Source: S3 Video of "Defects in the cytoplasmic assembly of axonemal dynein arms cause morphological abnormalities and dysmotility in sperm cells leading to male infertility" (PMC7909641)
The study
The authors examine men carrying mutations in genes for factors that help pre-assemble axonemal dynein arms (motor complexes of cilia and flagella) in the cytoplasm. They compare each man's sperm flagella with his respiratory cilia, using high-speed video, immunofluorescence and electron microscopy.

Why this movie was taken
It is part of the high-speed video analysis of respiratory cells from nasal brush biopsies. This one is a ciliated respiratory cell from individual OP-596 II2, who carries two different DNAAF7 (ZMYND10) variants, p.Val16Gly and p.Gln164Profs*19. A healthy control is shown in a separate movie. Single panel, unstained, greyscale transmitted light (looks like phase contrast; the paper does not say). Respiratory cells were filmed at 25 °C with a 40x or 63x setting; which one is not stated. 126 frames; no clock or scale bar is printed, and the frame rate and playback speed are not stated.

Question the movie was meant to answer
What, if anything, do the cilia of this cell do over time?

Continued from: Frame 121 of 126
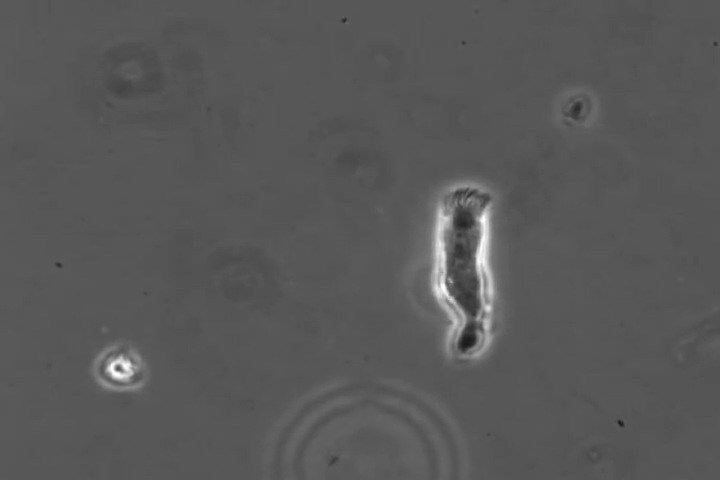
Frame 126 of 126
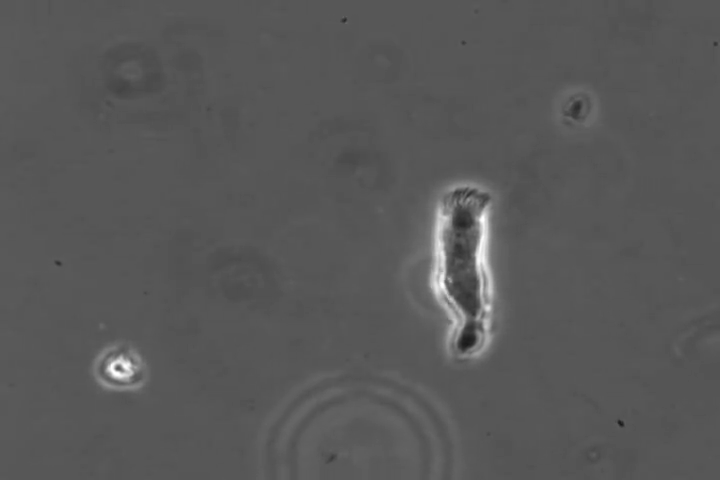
The cilia finish the movie as they began, at rest: the tuft keeps its combed-over fringe, and no shaft straightens, sweeps or carries a bend. Across the recorded frames this cell has grown cilia but shows no visible beating. That fits poor dynein arm assembly with two altered copies of DNAAF7, but one cell at an unknown frame rate cannot exclude rare strokes, loss of ATP or damage during brushing.

The chamber fluid is nearly stalled at first and turns again in the last frames. The large out-of-focus body beyond the basal foot slides away from the cell's side and edges toward the foot, while the faint body emerges further from the bend. The cell and its paired granules shift minutely the same way, with the tuft unchanged in shape. The only clear motion is therefore probably passive, and nothing suggests that these cilia drive it.

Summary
In a healthy airway cell, axonemal dynein arms use ATP to slide doublet microtubules, and the cilium converts sliding into bending. DNAAF7 (ZMYND10) is known from other work to help assemble these arms in the cytoplasm; mice without it make a normal number of motile-type cilia that lack both arms (PMC5895051), and their brain-lining cilia do not move (PMC6044906). This isolated columnar cell kept its apical-basal polarity and carried a full-looking ciliary tuft at frame 1, so ciliary growth itself had not failed. From frame 1 to frame 126 the cilia kept one shared lean and curve, with no visible stroke or travelling bend.

Loose material outside the cell did move, in a rhythmic back-and-forth drift rather than a stream. It turned from drifting toward the cell's side to drifting away near frames 5, 24, 42, 61, 79 and 98, about every 18 to 19 frames, and again near frame 122 after a slower, weaker swing. The cell's ciliated end swayed with it by about a hundredth of the cell's length, roughly twice as far as the foot, so the cell is probably tethered near its base. This was probably sloshing of the chamber fluid that the still cilia did not drive. No clock or frame rate is given, so times are frame numbers only.

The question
The cilia of this cell do nothing visible: they stay at rest throughout. The movie answers this clearly for visible beating in the recorded frames; frames 1, 21, 46, 87 and 126 show the same combed-over tuft. The shafts move only as a rigid part of the swaying cell. In the paper's control movie the cilia change position between frames as they beat, and in another patient (OP-6 II5) some ciliary movement is visible; neither occurs here. Strokes that are very slow, rare or too small to resolve are not excluded.

It answers the cause only partly. Immotility is what loss of working dynein arms would predict in a man with two different DNAAF7 variants, but the movie shows no arms. ATP loss or brushing damage could look the same in this one cell. In the paper's separate movie of his sperm, the flagella also keep their shape while control sperm move vigorously. That favours a shared motor defect over brushing damage, without proving it.

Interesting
1. The immotile cilia share a lean, whichever way the fluid drifts. Their basal bodies may be aligned despite absent beating, or the shafts may simply rest against one another. I am fairly sure of the lean, unsure of the cause. Staining basal feet, or electron microscopy of their orientation, would test it.

2. Small bright, rounded bodies sit against the cell just above its foot from frame 1 to frame 126, and the paired granules nearby show no clear transport. The bodies could be blebs from a damaged cell, or attached debris. Confidence is low. A viability dye and an ATP reporter, or adding ATP to permeabilised cells, would separate dying cells from cells lacking motors.

3. The cell sways in time with the fluid, most at the apex and least at the foot. I am fairly sure of the sway, and moderately sure it means basal adhesion with a free apex. Such a cell should rock if its cilia pushed, so the absence of any extra rocking is itself evidence for immotility. The source of the fluid's rhythm is unknown; a cell-free chamber on the same stage would show whether it is vibration.

